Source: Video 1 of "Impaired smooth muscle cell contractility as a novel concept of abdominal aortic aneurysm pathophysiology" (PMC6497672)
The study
The authors grow smooth muscle cells out of aortic wall biopsies from aneurysm patients and from control kidney donors with non-dilated aortas. They measure how the cells respond to ionomycin, mainly through electrical impedance, which depends on how much of an electrode the attached cells cover.

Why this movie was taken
To look directly at the cells during the stimulation used in the impedance assay. It is the full recording behind a figure panel of control cells, so no patient cells are expected here. Primary cells were seeded on a gelatin-coated glass-bottom dish, left overnight, kept at 37 °C and 5% CO2, and given ionomycin, a calcium ionophore that lets extracellular calcium in. Single panel, greyscale transmitted light, no fluorescent marker. Methods: images every 10 s for 1 h; the video is said to be sped up 900x. No clock is printed, and the exact moment of ionomycin addition is not marked. Scale bar 50 µm. Faint player controls at lower left are not part of the image.

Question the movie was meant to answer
What, if anything, happens to the shape, spread area and contacts of these cells around and after ionomycin stimulation, and do all cells behave alike?

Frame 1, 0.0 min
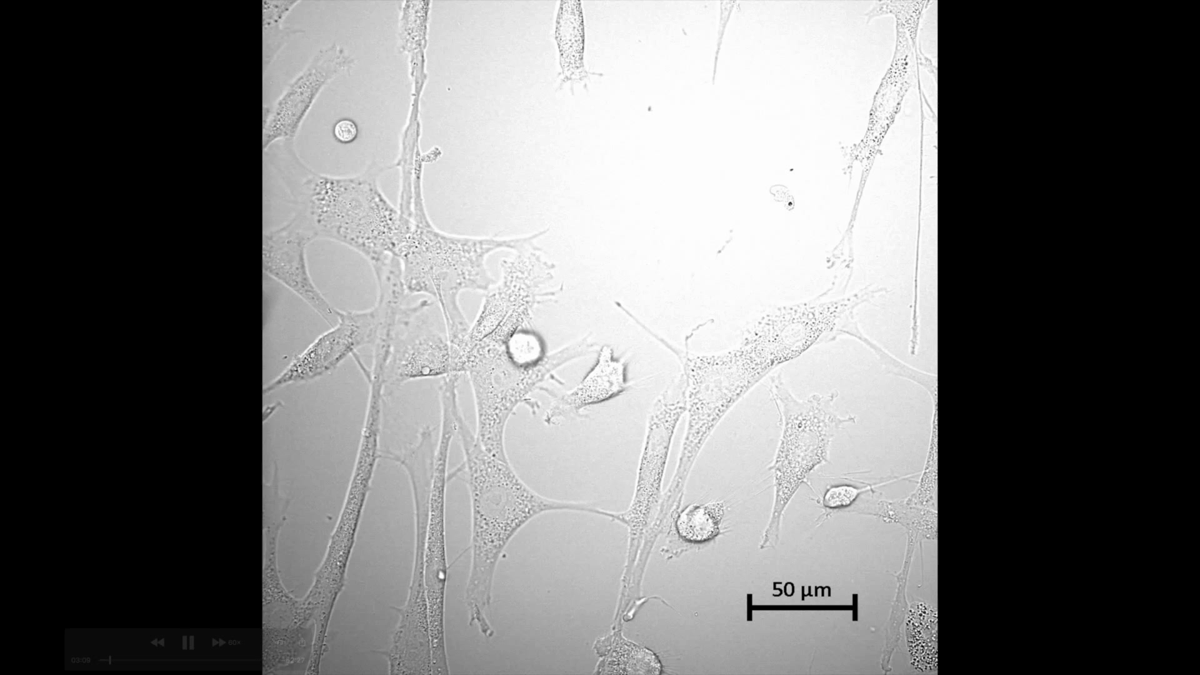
These are vascular smooth muscle cells grown out of a control aortic wall, whose job in the vessel is to hold tension and shorten on demand. In smooth muscle generally, a rise in cytosolic calcium activates calmodulin and myosin light chain kinase, and phosphorylated myosin pulls on actin bundles anchored at adhesions to the matrix. Ionomycin bypasses receptors and membrane voltage by carrying calcium in directly, so it tests the machinery downstream of calcium entry. A cell that wins against its adhesions should draw in and cover less substrate, which an impedance electrode would read as a drop; a cell that stays anchored could build tension with little change in shape.

At this point most cells are attached and extended on the gelatin: some are long spindles, others broad and thin with a visible nucleus amid granular cytoplasm. The culture is subconfluent, with bare substrate between cells, but on the crowded side cells overlap and touch through tapering processes, their concave free edges suggesting tension between anchor points. The population is already mixed. A few cells are compact or round, some with fine fibres still reaching the substrate; these may be poorly spread, dividing, dying or already contracted, and a single frame cannot say which.

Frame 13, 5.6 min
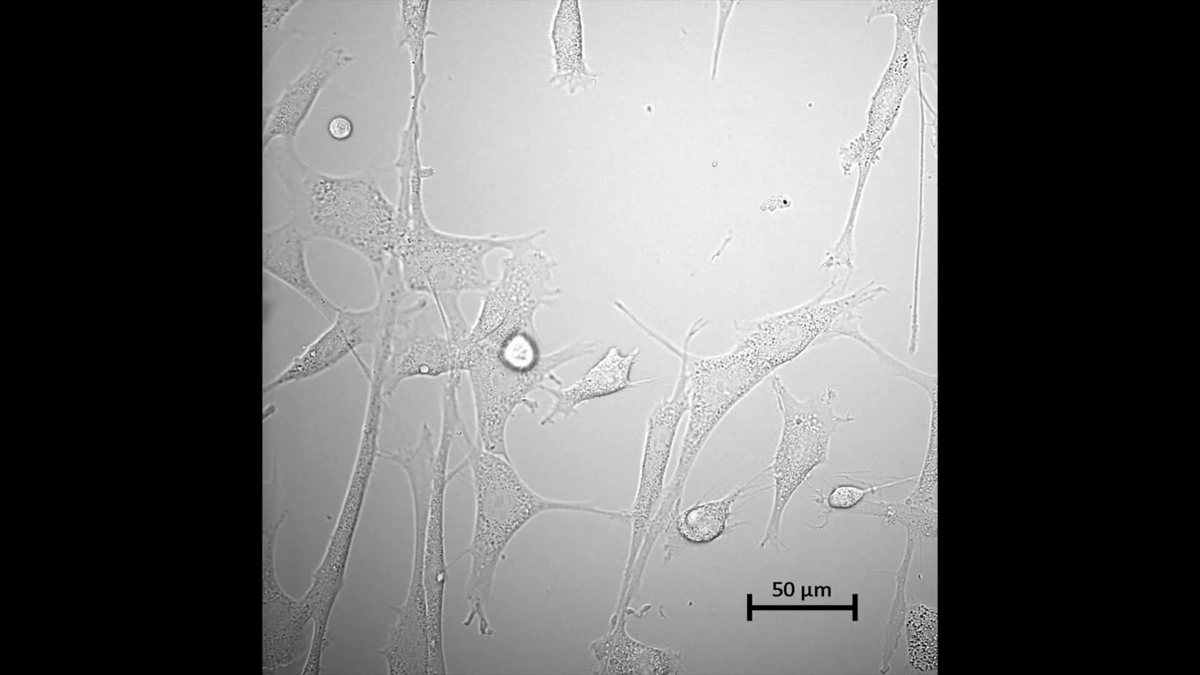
The population holds its tension and stays spread over these minutes. The long spindles and broad cells keep their anchor points, concave edges and mutual contacts, so there is no coordinated shortening that would mark a calcium-driven contraction. Either ionomycin has not yet acted, or any added force is being held by the adhesions; the frames cannot tell these apart.

What does change is local, and mostly in the direction of spreading. The compact, fibre-bearing cell near the lower right takes on a teardrop shape with a process reaching toward its neighbour, and the rounded cell at the lower margin flattens and widens. The small angular cell in the middle looks flatter too, though a shift in focus or illumination may add to that. Some compact cells were therefore probably still attaching or respreading, rather than already contracted. Process tips elsewhere are only modestly remodelled, as expected of ordinary actin-driven exploration. The bright round cell in the cluster remains round.

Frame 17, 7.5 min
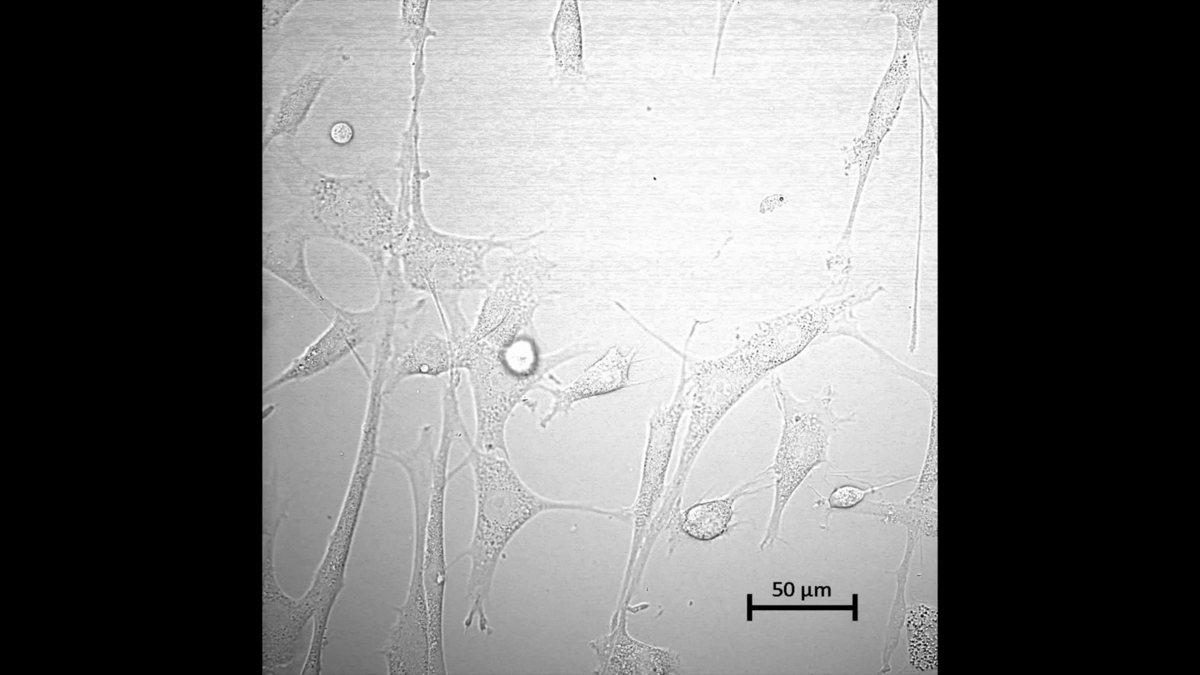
The cells still hold their tension and anchorage: the spindles keep their length, the stretched edges around the cell-free gap in the crowded cluster keep their curvature, and the slender bridges between neighbours stay intact. No contraction has started that outweighs adhesion. The teardrop-shaped cell near the lower right keeps its reaching process and body close to the same size, with a smoother, more even interior, perhaps from slow respreading.

In the last frame the field brightens and shows banding, but it had dimmed steadily since the start and only returns to about its opening level. The brightening is therefore a poor sign that ionomycin went in, and whether these minutes are an unstimulated baseline stays open. The ruffled margins of the upper cells look reduced in this frame only, and the glare and banding could hide such thin lamellae, so retraction there is unproven.

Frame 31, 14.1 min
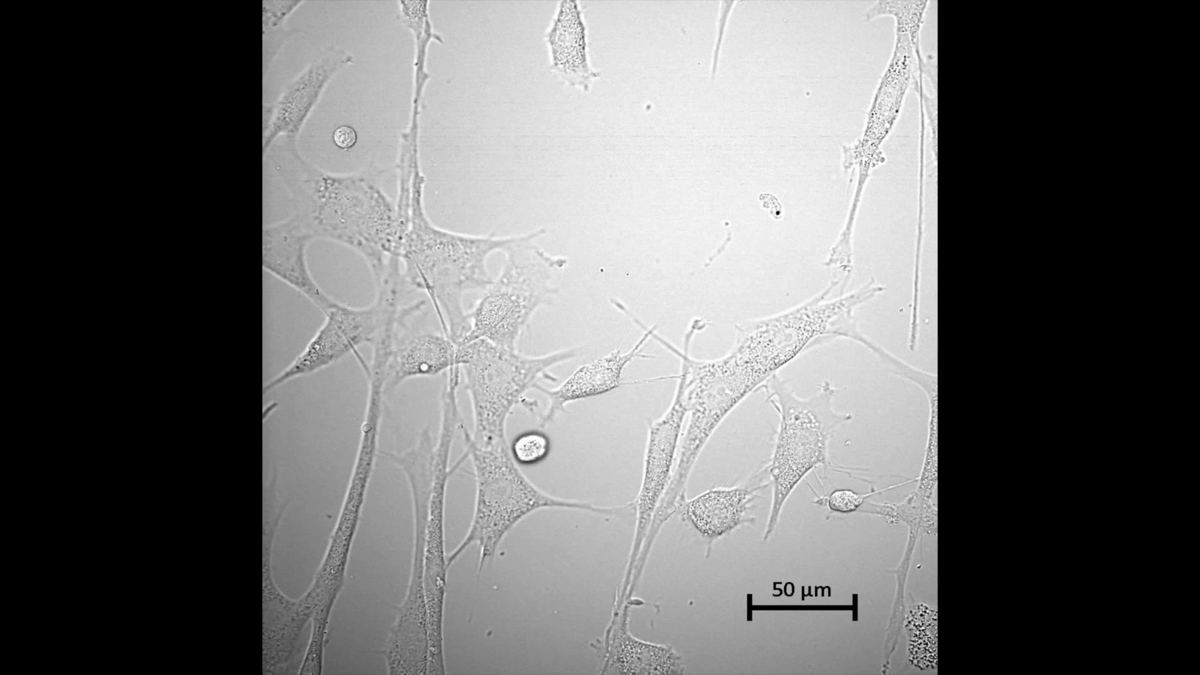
Individual cells now remodel their anchors, pulling some in and sending others out, while the population stays attached. The central cell below the cluster withdraws its forked lower process by roughly 35 µm, most of it after about 11 min, as a side process thickens onto the neighbouring spindle. Its long sideways bridge also weakens: the dark cytoplasmic core draws back from the large spindle, which it reaches by the end only through a pale strand. Calcium-driven myosin force is plausible, but ordinary protrusion-retraction cycles could do the same.

The small angular cell narrows its broad front, but it also extends: one thin process advances about 15 µm and another lengthens until it meets the large spindle. That is probably actin-driven protrusion, not only fibres left by a retracting margin. The teardrop cell becomes flatter and spiky-edged, and the long spindles barely change.

The bright round cell shifts about 40 µm across its neighbour, so it is probably loosely attached and rolling or carried by fluid. Ruffles reappear on the upper cells as the glare eases, so their earlier loss was probably optical. Ionomycin timing remains uncertain.

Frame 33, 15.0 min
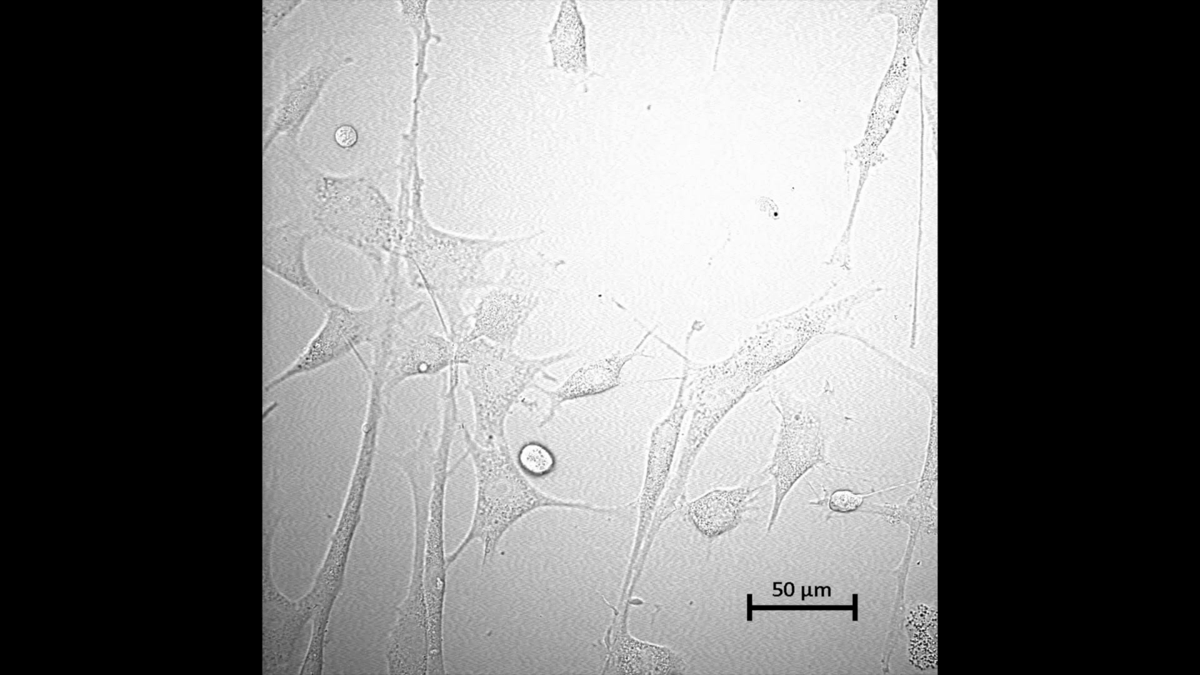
The smooth muscle cells remain anchored and spread through this minute, so no contraction yet outweighs adhesion. The lower-left spindles keep their length, the oval gap in the crowded cluster keeps its taut curved rim, and the central cell keeps its thin sideways link without further clear withdrawal. The small angular cell also keeps its fine processes.

Only the bright round cell clearly moves, drifting about 6 µm along its neighbour's concave edge and looking more oval. That fits weak attachment, though rolling and slight deformation cannot be separated. The smaller round cell at upper left stays put.

The field brightens again with fine rippling, but this follows a single darker image and only restores the level seen a minute earlier. Loose specks drift no more than in other intervals. Neither is good evidence that ionomycin has been added. The upper cell's ruffled lower margin fades in the glare, so its loss cannot be read as retraction.

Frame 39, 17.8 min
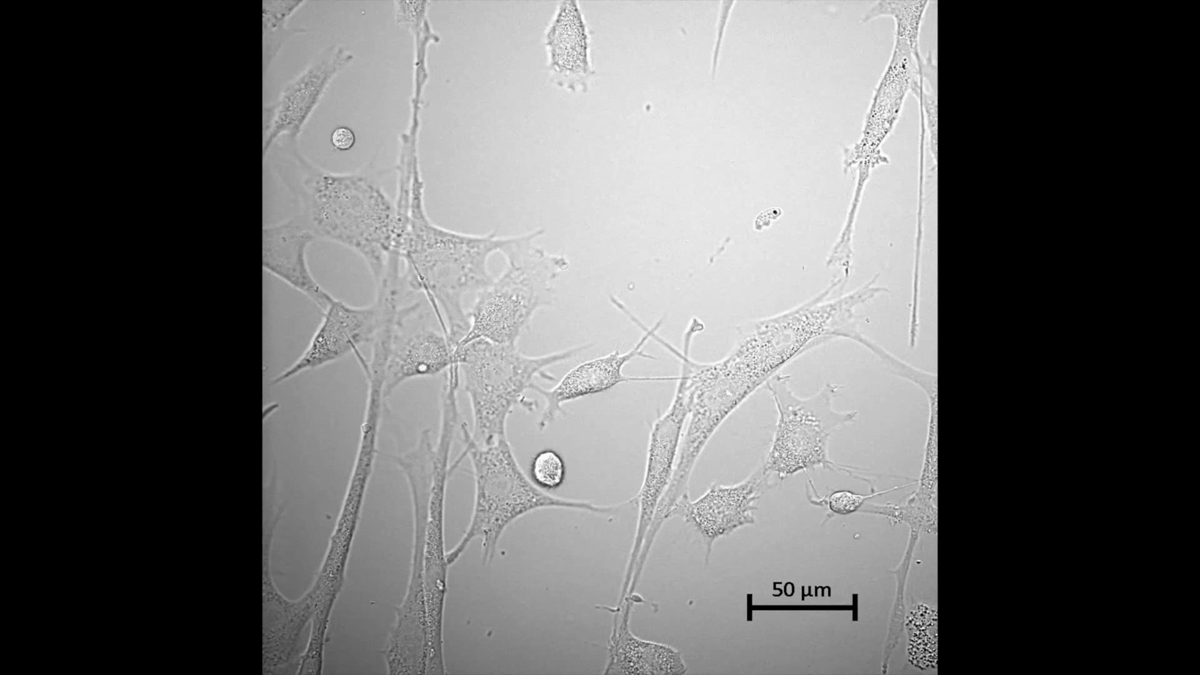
One cell now clearly releases an anchor, while most keep their spread area. The flat cell between the spiky-edged cell and the small fibre-bearing cell pulls its tapering tail in by about 25 µm over the whole interval, in unequal steps, until the tail merges with a broad lower edge. Its opposite, pointed lamellae stay where they were. Myosin tension probably overcame the tail's adhesions while the other anchors held, so this is retraction of one end and not shortening of the whole cell. Local calcium-driven force could contribute, but ordinary rear retraction during migration does the same.

The cell below the oval gap also draws in its tapering tip by about 5 µm, late in the interval. The long spindles, the gap's rim and the central cell's thin sideways link hold, so there is no synchronous shortening. The round cell creeps another 7-8 µm, still poorly attached.

The glare persists until the last image, which is darker and shows the upper cell's ruffled margin again, so its apparent loss was optical. If ionomycin is already present, it has not yet triggered a uniform contraction.

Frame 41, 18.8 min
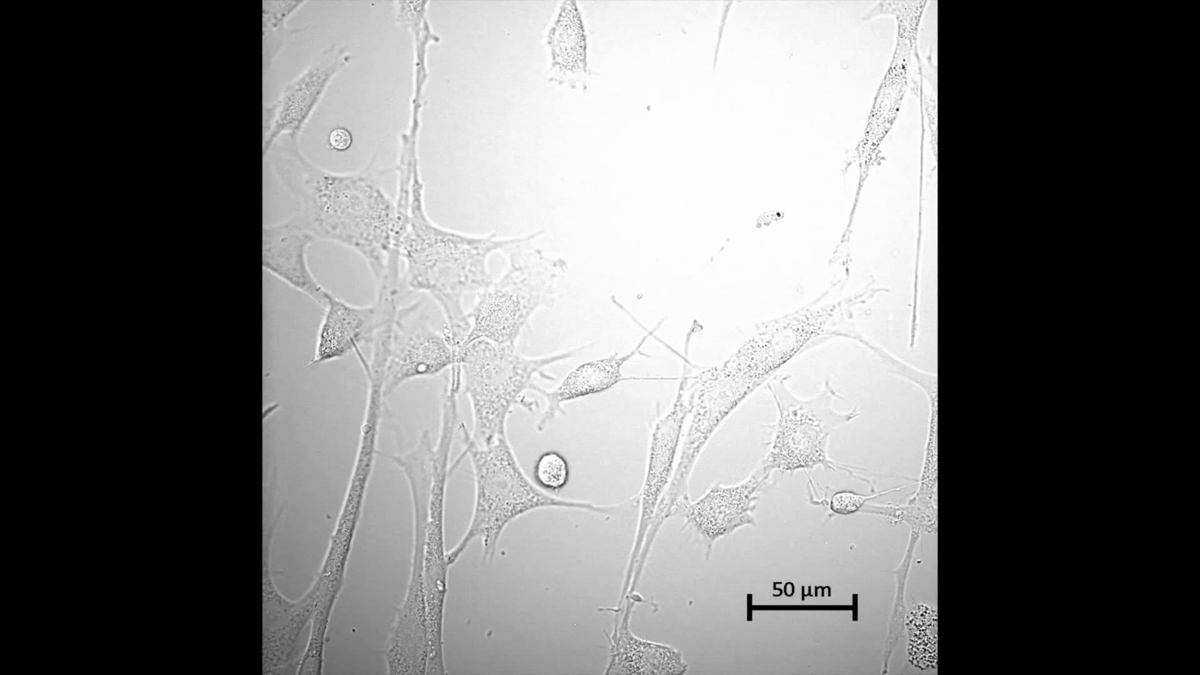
Tension stored in two slender processes is released abruptly, both within the last minute, while the rest of the culture stays anchored. The cell below the oval gap loses its tapering tail: the tip snaps in by about 20 µm, leaving a short point and a compact, granular body. After the slow 5 µm withdrawal noted earlier, this looks like adhesion failure followed by elastic and myosin-driven recoil. The taut, dark fibre crossing the crowded cluster also disappears, with small granular remnants near its lower end, so it probably detached or broke and retracted.

Their coincidence suggests a shared trigger but does not identify one: a rise in calcium could raise myosin force or weaken adhesions, and fluid shear could break weak anchors. The field brightens at the same time, but the image before it was unusually dark and the new level is the earlier one, so this does not mark an addition. The long spindles, the gap's rim and the central cell's thin link hold, so this is not yet general contraction. Ruffles fading on the upper cells remain unreadable in the glare.

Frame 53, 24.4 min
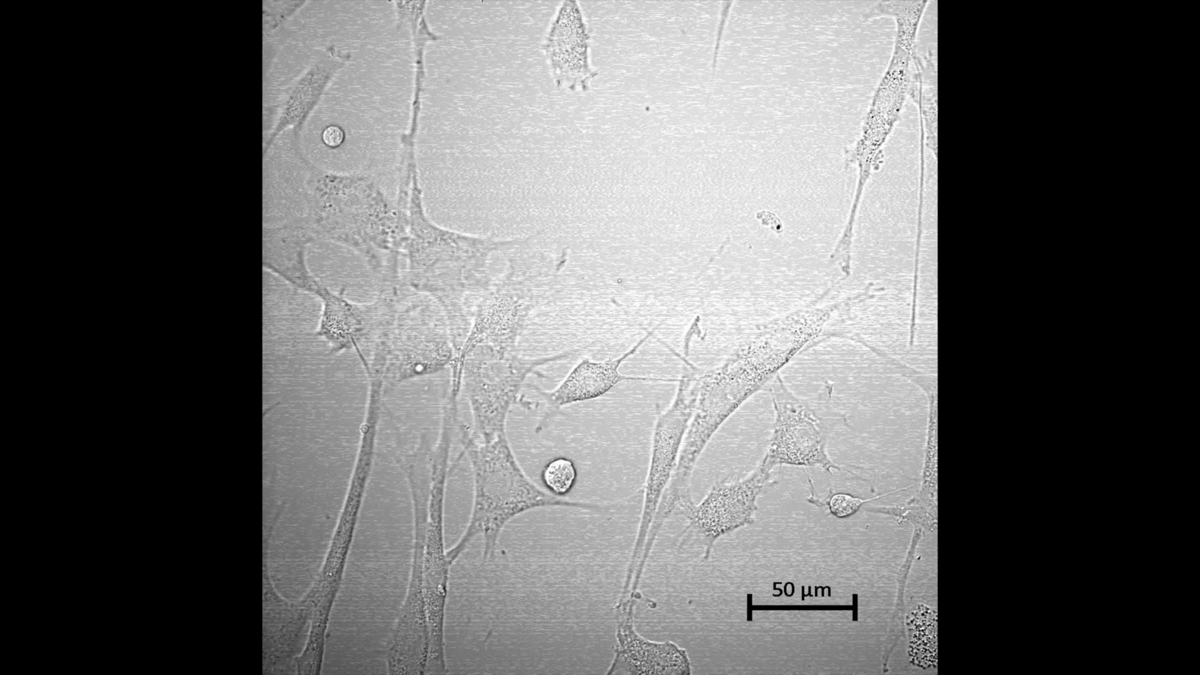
The cell below the oval gap finishes the collapse that began when its tail gave way, then stabilises, while most of its neighbours stay spread. It draws in its remaining point by about 10-12 µm, nearly all by 20.6 min, and becomes a compact, granular body with short spikes, still tethered to the long spindle by a fine process. Rapid recoil, slower actomyosin shortening and a halt against the surviving adhesions would explain this sequence. The oval gap beside it loses about 8% of its area by 22.5 min, so the bordering cells spread slightly into the gap as this cell gives up substrate on its other side.

The spindles and the central cell's thin sideways link hold for more than five minutes after the two releases, so no prompt, general shortening followed them; local anchor failure explains those releases as well as calcium does. The spiky-edged cell trims some lateral processes, and the fibre-bearing cell becomes slightly rounder; both may be limited contraction or ordinary remodelling. The large round cell creeps about 5 µm.

Streaking and lower contrast late in the interval make the apparent broadening of a cell within the cluster uncertain.

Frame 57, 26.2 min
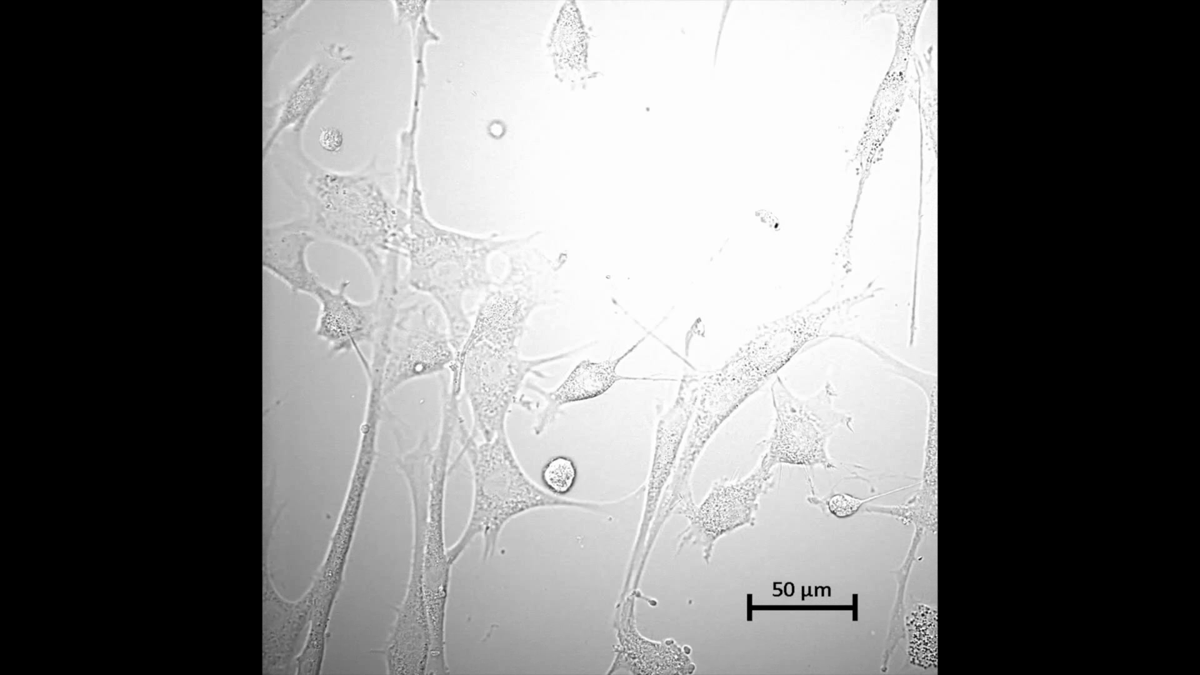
The cell at the lower margin starts to bleb while most of the culture keeps its anchors. Its smooth right edge carries several distinct rounded bulges by 25.3 min, and they are larger by 26.2 min. In blebbing generally, actomyosin pressure pushes membrane out where the cortex has weakened or detached, and calcium rises sharply in expanding blebs (PMC7817837). Calcium-driven contractility could therefore do this, but so could membrane injury or early death.

The small round cell at upper left also loses its smooth outline, though only in the last frame, so a focus change remains possible. The compact cell below the oval gap shows a short spike into the gap, either new or previously hidden by streaking.

A round floating body enters the field at 25.3 min and travels about 50 µm by 26.2 min, so the medium above the cells is moving. This makes the minutes just before 25.3 a plausible time for an addition, though it does not prove one. The brightening at 26.2 min only follows two dark images. The long spindles and the central cell's thin link hold; the upper-right spindle's tail looks thinner and beaded, but glare obscures it.

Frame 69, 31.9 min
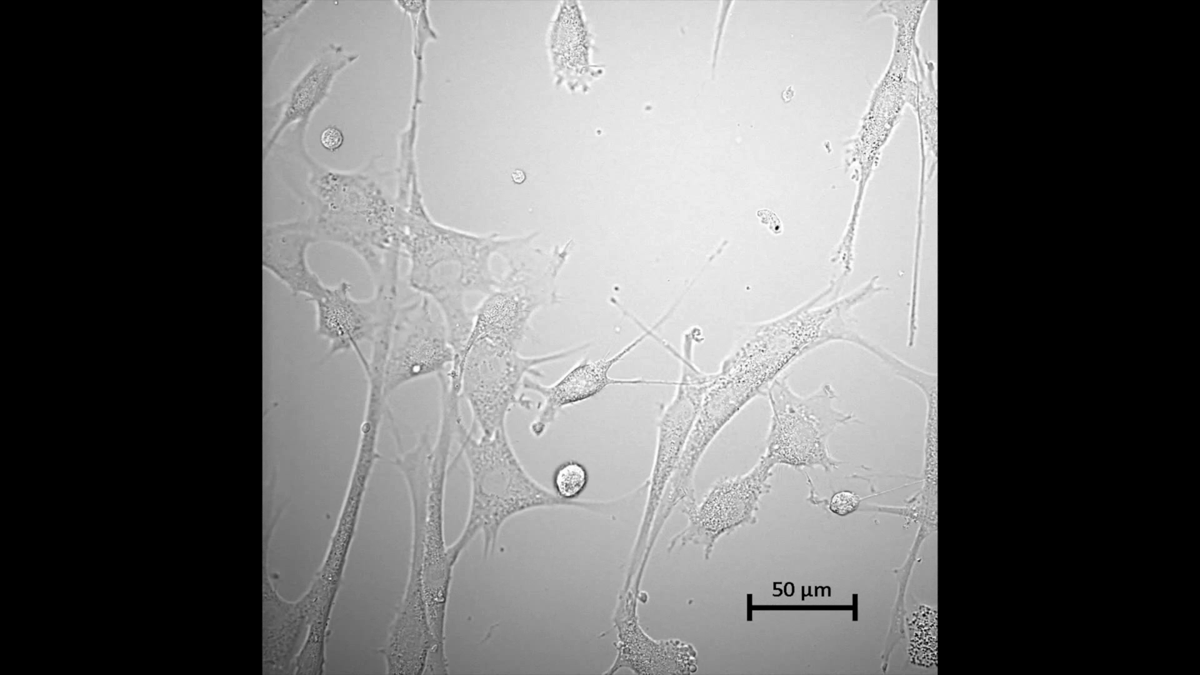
The blebbing cell at the lower margin stays attached and keeps cycling its surface instead of progressing to collapse. Rounded lobes a few micrometres across are still forming at 29-30 min, and by 31.9 min they have been replaced by a cluster of smaller lumps. This fits blebs being retracted as actin and myosin rebuild the cortex beneath them while others form; attachment argues against collapse so far but does not exclude injury. A stalked knob at the spindle tail beside this cell, present before the blebs, shortens from about 12 to 5 µm and is more likely a retracting remnant than a bleb.

The small round cell at upper left regains a smoother outline by about 29 min, so its earlier roughness was transient or a focus effect. The fibre-bearing cell goes the other way, changing from teardrop to nearly round while its fibres hold, probably through local contraction or weaker adhesion. Short spikes from the compact cell extend and retract into the oval gap.

The floating body settles by about 28 min. The upper-right spindle's tail is intact now that the glare has cleared. The long spindles and the central cell's thin link also persist. If ionomycin entered near 25 min, it has not caused general shortening in over five minutes.

